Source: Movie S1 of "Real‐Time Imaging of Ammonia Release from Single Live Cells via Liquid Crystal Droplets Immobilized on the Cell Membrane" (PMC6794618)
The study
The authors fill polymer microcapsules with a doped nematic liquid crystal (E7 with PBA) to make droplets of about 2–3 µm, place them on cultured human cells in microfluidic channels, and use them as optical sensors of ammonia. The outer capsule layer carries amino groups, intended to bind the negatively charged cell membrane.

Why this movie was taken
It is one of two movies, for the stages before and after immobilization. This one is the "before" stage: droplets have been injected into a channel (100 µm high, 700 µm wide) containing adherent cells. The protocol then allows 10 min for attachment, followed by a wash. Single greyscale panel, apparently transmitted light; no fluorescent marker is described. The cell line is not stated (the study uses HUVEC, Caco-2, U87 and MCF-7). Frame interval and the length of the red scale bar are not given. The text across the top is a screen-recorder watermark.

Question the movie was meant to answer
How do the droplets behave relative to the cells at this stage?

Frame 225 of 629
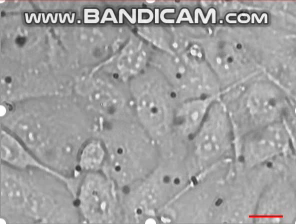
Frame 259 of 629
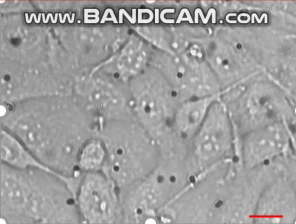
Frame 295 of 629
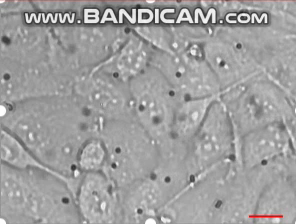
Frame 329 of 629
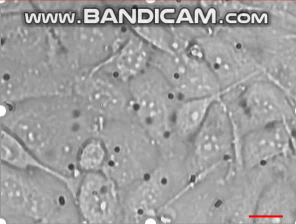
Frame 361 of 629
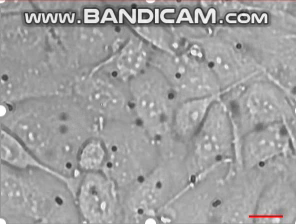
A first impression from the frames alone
Process doublet docks beside a bright spot, then swings one way into line with the process, its free end moving upstream. Seen: early on the doublet lies across the process. It creeps downstream along it until about frame 267 and stops with one end against a bright spot that stays fixed. From about 295 to 461 its long axis turns progressively through the vertical until it lies roughly along the process, and its centre shifts slightly upstream. Earlier notes recorded the turning but not its one-way course or its upstream sense. Inference: a pair pinned at its downstream end should trail with the flow, so an upstream swing suggests something more, such as a second bead zipping onto the process, local membrane or process movement, or recirculation behind the process. Brownian pivoting could also produce it by chance.

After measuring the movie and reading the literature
Bead pair pivots on a cell process
One pair of sensor droplets crosses a thin cell process, stops beside a bright spot and swings its free end against the flow, but two of two other pairs in the movie turn as far, so chance pivoting of a loosely held pair is enough to explain the turn, although a brief hold against the process remains possible.

Decisive tests for adhesion or cell activity (fixed cells, an actin inhibitor, neutral shells, a known time base) cannot be run on this file, and the tests that can be run are mixed. What follows concerns one pair, on one process, in one movie.

Seen: the pair turns and its free end moves against the flow. The recording refreshes about every 17 file frames. The pair begins beside the process on the lower-right and, between frames 189 and 259, crosses to the upper-left just above the bright spot; it does not just creep along it. The spot is fixed to about a pixel. From 259 to 461 the axis goes from 118° to 50°, the process lying at 36-40°. Until frame 409 the lower end stays near the spot while the upper end moves 4 px rightward; neighbours move leftward in 34 of 39 steps. The slight upstream centre shift is the geometry of a pivot.

Against the special reading: two of two other pairs turn as far. A pair over a flat area went from 236° to 174° in nearly the same frames with its centre almost still; a mobile pair turned over 200° one way. Equal windows reach this net turn in 56% and 62%, and resampled steps give 0.16 and 0.31. Over 155-461 the sign-flip p is 0.15. After 409 the lower end leaves the spot and the pair fades more than reference droplets do, so any alignment did not last.

Against my reading: the chosen window gives p=0.034, directedness 0.85 is never met by the mobile pair, and the last five angles span only 3°, unmatched in 60 overlapping windows of the other pairs. Two of those angles come from a faded pair. The slow pair may be anchored too, so it is an imperfect control. The largest step, -31°, falls on a small whole-image shift, but the other pairs turned only -2° and 0° then, so a jolt is not a good cause.

In Movie S2 seven elongated objects, mostly clumps, hold their axes within about 7°. That this pair was not yet firmly bound is inference.

The passages, supplement text and figures I read describe no such motion. End-held colloids pivoting under flow are known on glass, turning towards the flow (PMC10620997). What remains is one turn the other way, best read as chance pivoting of a loosely held pair, with brief contact with the process at about one in five to six.

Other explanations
1. Short-lived contact of the second droplet with the process (zipping), about 20%. For: final angle 10-15° from the process; turn opposes the flow; steady to 3° for five images, 0 of 60 windows elsewhere. Against: the lower end then leaves the spot and the pair fades by 481; the slow pair turned likewise with no process nearby; one event.
2. Jolt of stage or focus as cause of the -31° step, about 8%. For: same refresh as the 0.4-0.7 px image shift. Against: the other two pairs turned only -2° and 0° at that step; the turn had begun earlier; the shift biases the fit by at most 11° at full contrast, so a real step remains. My first estimate for this rival was too high.
3. Local recirculation or steering by the process, about 8%. Against: neighbours move leftward in 34 of 39 steps. Flow at the pair's own height was not mapped.
4. Membrane or process movement, about 4%. Against: the spot is fixed to about 1 px and the process line does not visibly move. Surface motion without visible movement is untested.
5. Pure fitting artefact, below 1%: visible in raw pixels.

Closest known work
PMC10620997 (opened by passages): prolate colloids stuck by one end to glass rotate in plane under microchannel flow and tend to align with it; rear-anchored ones swing through obtuse angles to trail. Same: elongated particle held at one end, pivoting in plane under flow. Differs: glass not cells, rods not droplet pairs, stepped flow rates, and turning towards the flow. What is left as new: one turn against the flow to near the line of a cell process, not separated from chance.
PMC8076158 (not opened, abstract only): bright-field measurement of translational and rotational Brownian motion of small anisotropic colloids; no cells or anchoring.
PMC6137606 (not opened, abstract only): polyelectrolyte microcapsules trigger membrane protrusions in A549 cells; about uptake, not pivoting.

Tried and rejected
A first fit with a 75th-percentile background was contaminated by slow droplets and replaced. Angles at 67-139 were dropped because a passing droplet overlaps the pair. Threshold moments wobble over 311-377 but are biased by the process (synthetic 110° and 30° came back as 88° and 40°). Shared rotation: step correlation -0.04 with the slow pair, 0.31 with the mobile pair. Jolt as common cause: others did not turn. My earlier remark that the slow pair has equal plateaus is withdrawn: its steadiest 5-image span is 10.7°. The first contact sheet in a check was mis-cropped.

